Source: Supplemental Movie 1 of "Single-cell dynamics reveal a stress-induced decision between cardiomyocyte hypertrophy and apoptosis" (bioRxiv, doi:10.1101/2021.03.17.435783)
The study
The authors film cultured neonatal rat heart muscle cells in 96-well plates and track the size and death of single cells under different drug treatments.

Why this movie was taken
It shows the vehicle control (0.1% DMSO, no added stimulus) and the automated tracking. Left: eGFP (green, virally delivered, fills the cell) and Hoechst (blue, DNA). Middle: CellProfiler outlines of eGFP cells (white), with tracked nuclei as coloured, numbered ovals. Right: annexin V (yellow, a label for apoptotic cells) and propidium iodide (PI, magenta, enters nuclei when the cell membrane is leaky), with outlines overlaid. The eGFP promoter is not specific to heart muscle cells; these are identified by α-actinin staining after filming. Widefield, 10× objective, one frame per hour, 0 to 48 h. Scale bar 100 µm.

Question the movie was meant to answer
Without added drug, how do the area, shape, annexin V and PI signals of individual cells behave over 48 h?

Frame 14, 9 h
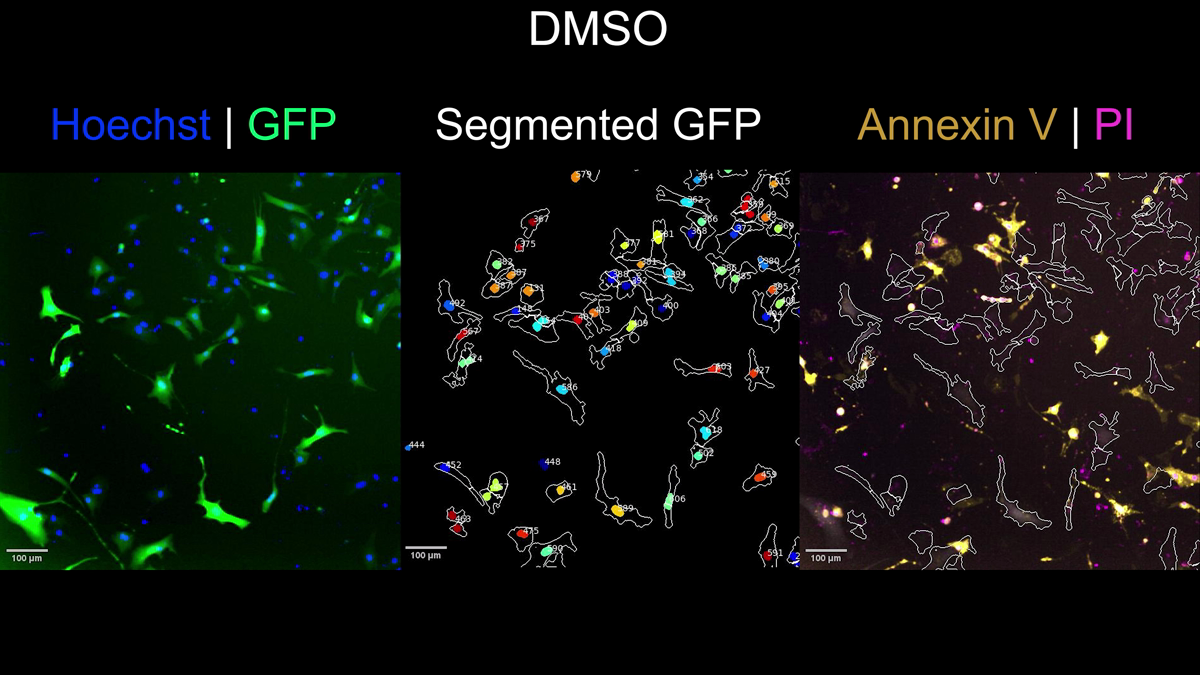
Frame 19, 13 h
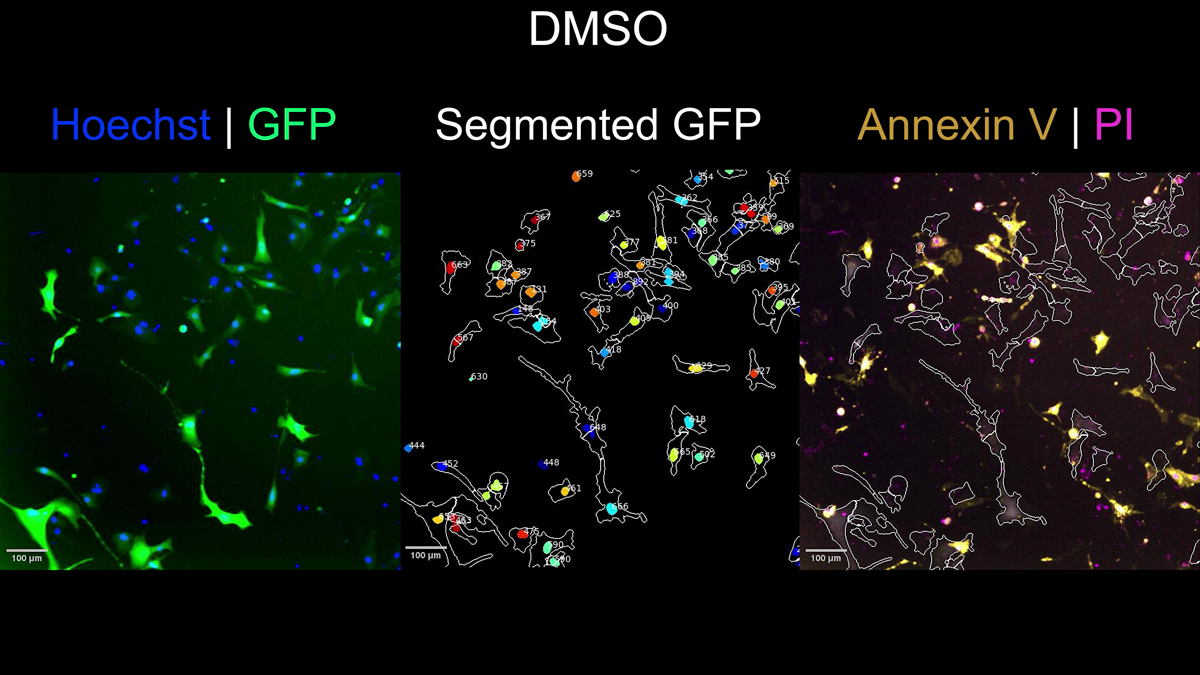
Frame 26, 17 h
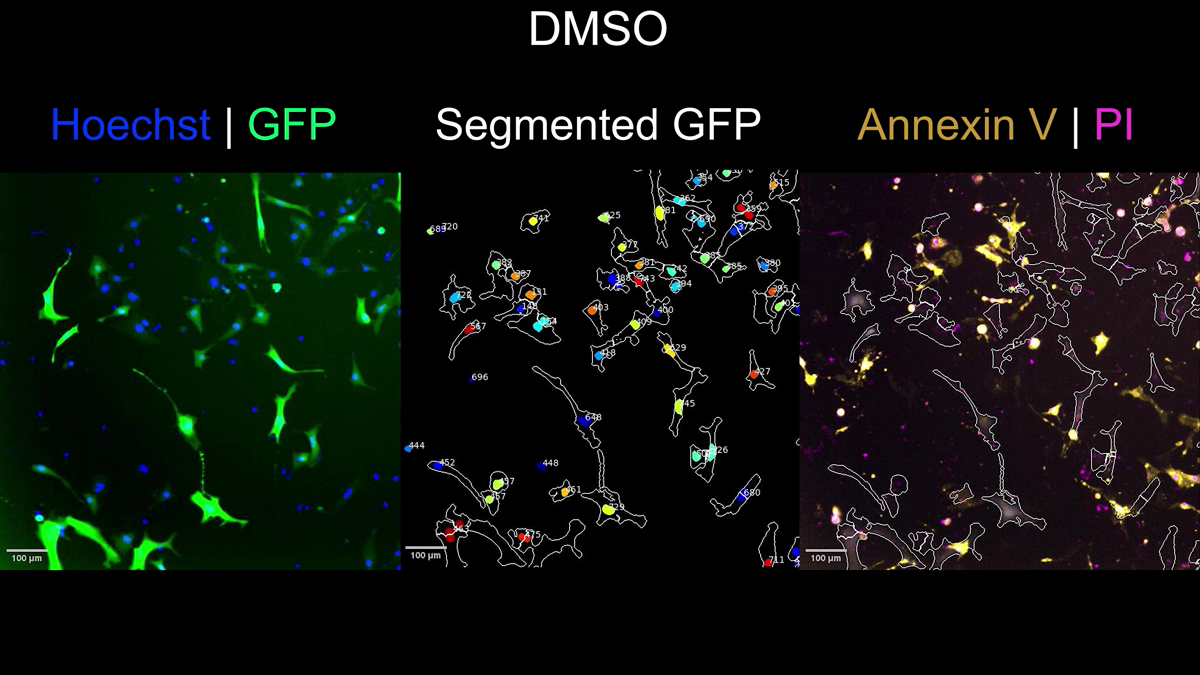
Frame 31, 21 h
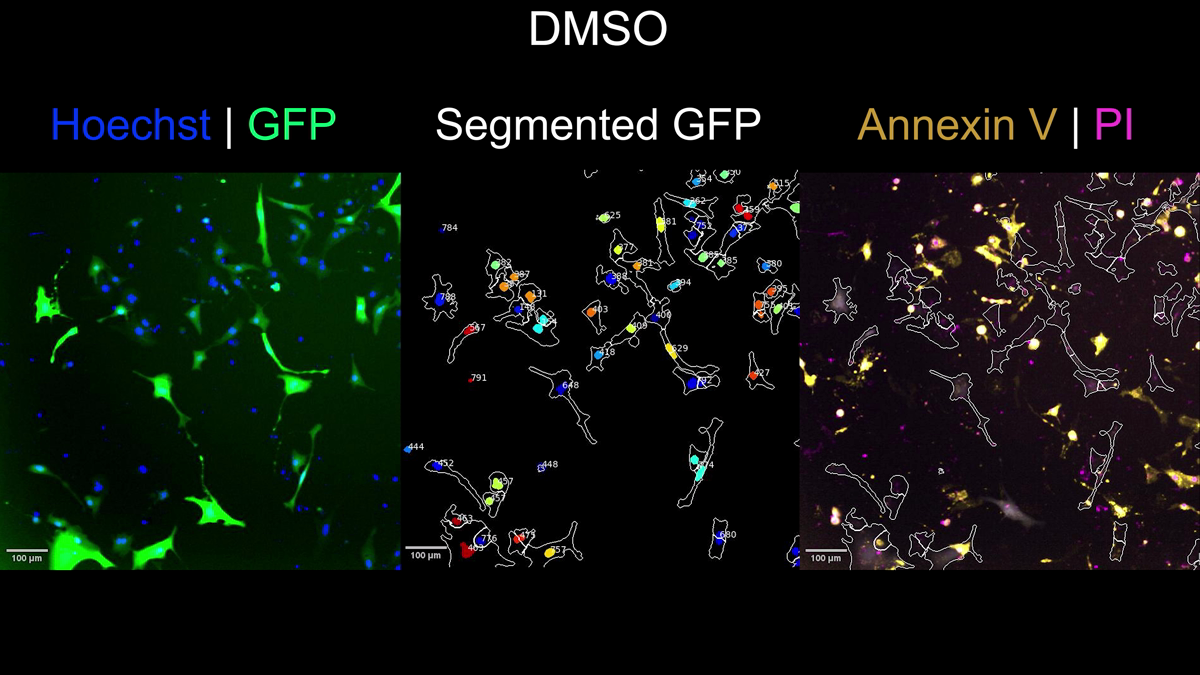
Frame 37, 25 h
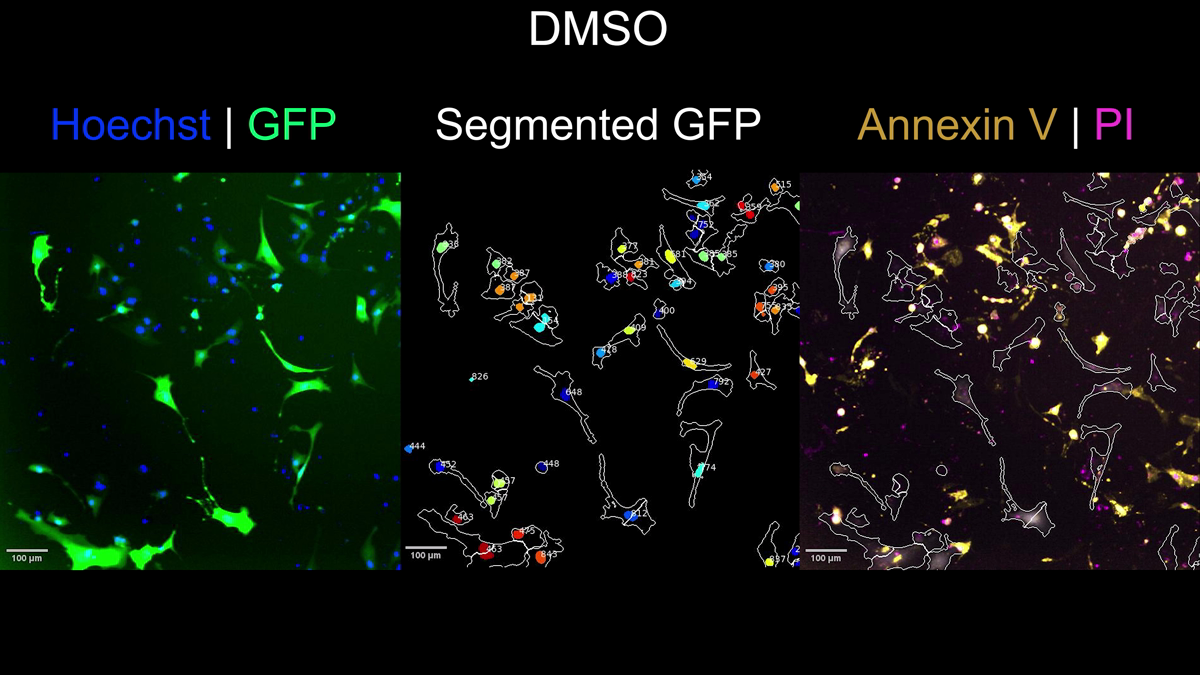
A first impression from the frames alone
A torn process stays pinned at one substrate point for about 39 h and is later refilled as a thick arm. After the process snaps at about 9 h, its free tip appears to stay at nearly the same place on the dish until 48 h. Meanwhile the cell body moves back and forth, the process thins to a string of beads (about 16–27 h), then thickens into a stable arm from about 29 h. The usual picture is that a beaded retraction tail is residue that detaches or breaks up. Here it seems to be a living tether that keeps its adhesion and can refill with cytoplasm. The left-edge cell's beaded tail refilled too, so reversible pearling may be general in these cells. A long-lived fibrillar adhesion or a patch of deposited matrix could hold the tip.

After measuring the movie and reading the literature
A thin beaded cell tail fills up again
In an untreated culture of newborn rat heart cells, one cell's torn tail thinned for hours into a string of beads without losing its connection to the cell, its end slid by no more than about 27 µm over the 28 h when it could be followed, and the tail then filled again into a thick arm.

A migrating cell often drags a thin tail that beads and is then lost. The first reader saw one tail in the vehicle-control movie stay fixed and later refill. I asked whether it was one continuing structure and how fixed its end was.

What could not be tested comes first. There is no membrane, adhesion or matrix label and no perturbation, so the anchor, flow between beads and cause are inferred. The one available causal test, thickness against body distance, gave a correlation of -0.74 that failed time-aware tests; at equal distances the arm was beaded early and thick late.

The file has 47 distinct images, about one per hour, with stable registration after the first hour. The tail breaks at 7-8 h. Another cell covers its new end at about images 11-17; the end is at the same place before and after. Over the next 28 h it recedes about 13 µm, advances about 27 µm as the arm fills, and recedes again along one line, while the body ranges about 130 µm. It is held near one place, not pinned.

The refill is real in this cell. Signal links tip to body in 39 of 39 images, at least 11 grey levels above background, while empty starting points give none. Integrated signal falls from 530 to 114 and recovers to about 635; beads appear and smooth out. The arm then thins partly again.

Generality is weak. One process in the phenylephrine movie beads and smooths along its trunk with its end bulb nearly still, but its side branch brightens without measurable loss of beading, GFP rises generally with that drug, and the cell then dies. A left-edge process recovers by eye only, while that cell's other beaded tail is lost. The same cell's lower-right arm, which I first counted, does not refill when measured properly. No case was seen in sampled staurosporine or 10 µM isoproterenol frames.

The best account is one continuing process that thinned and refilled; regrowth along a disconnected strand or deposited track remains possible. The cell's type is not established, since the GFP is not muscle-specific. The paper does not discuss or plot this in its text or Figs 1-4 and S1-S3. Retraction fibres with held tips that guide respreading are known in mitosis, and cells return over footprints. What is left as new is one slow, spontaneous reversal of beading in an interphase cell: a modest caution that a beaded tail is not always discarded.

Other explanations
1. New arm grown along a broken strand or deposited track (about 20%). For: the tip advances 27 µm from its most retracted point during filling; 10x, 1 h sampling; cells revisit deposited footprints (PMC8257581). Against: signal connection never lost and filling follows the same line.
2. Identity change while the upper cell covered the tip at #11-#17 (affects only the 39 h claim, about 15%). For: tip unresolved for about 7 images. Against: tip before (199-201, 451-456) and after (200, 452) coincide and strand-to-body connection is kept throughout. The #18-#46 sequence (28 h) stands regardless.
3. Drift, repeated frames, display scaling or rising GFP (about 3%). Drift small, duplicates removed, background 18-22 grey levels; median DMSO GFP is nearly flat in Fig. S3B, though this cell was not measured separately.
4. Dying process (about 2%). No clear yellow annexin on the arm, and the cell is intact at 48 h. Against this dismissal: its body looks whitish and brighter in the annexin/PI panel late in the movie; GFP bleed-through and true staining cannot be separated.
5. Fibrillar adhesion, fibronectin patch or trapped debris at the tip: untested. A small Hoechst/PI speck lies near the tip in some frames.

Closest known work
Nearest opened: PMC7614879 (passages). Mitotic retraction fibres are tethered at their tips by integrin structures, and daughter cells respread along them. Same: thin fibre with a held tip is later re-used. Different, and what is left: here an interphase, undrugged cell, a visibly beaded strand, thinning and refilling over about 20 h; 1 cell measured.
PMC10165398 (passages opened): retraction-fibre tips stay in mitotic HeLa cells and slip in Accutase-treated interphase cells. Same: held or slipping tips. Different: induced detachment.
PMC8257581 (passages opened): MDCK cells deposit fibronectin/laminin footprints and return over 48-96 h. Same: back-and-forth over visited ground. Different: no tether.
PMC10431708 (abstract only): fibroblast membranous tracks anchored by beta5 integrin, used by other cells.
PMC7617726, PMC11349668 (abstracts only): migrasomes form on retraction fibres and are released; the beads here are not shown to be migrasomes.
Recalled, not found by search: reversible pearling of cell extensions after actin disruption; reversible axonal beading. Leads only.

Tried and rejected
Pinning at one point: rejected, tip slides 27 µm. Snap at 9 h: it is 7-8 h. Unbroken tip tracking for 39 h: not possible at about #11-#17. Lower-right arm as a second example: withdrawn after ridge measurement. Left-edge upper tail as refilling: rejected, it was lost. General reversible pearling: not supported by counts of 2 measured cells. Body distance as driver: fails shift, difference and equal-distance checks. Technical failures: first tip search clipped at y=450; fixed-endpoint tracing gave false zeros; Hoechst speck tracking gave NaN; PE side-branch bead index and second bulb did not support the visual impression.

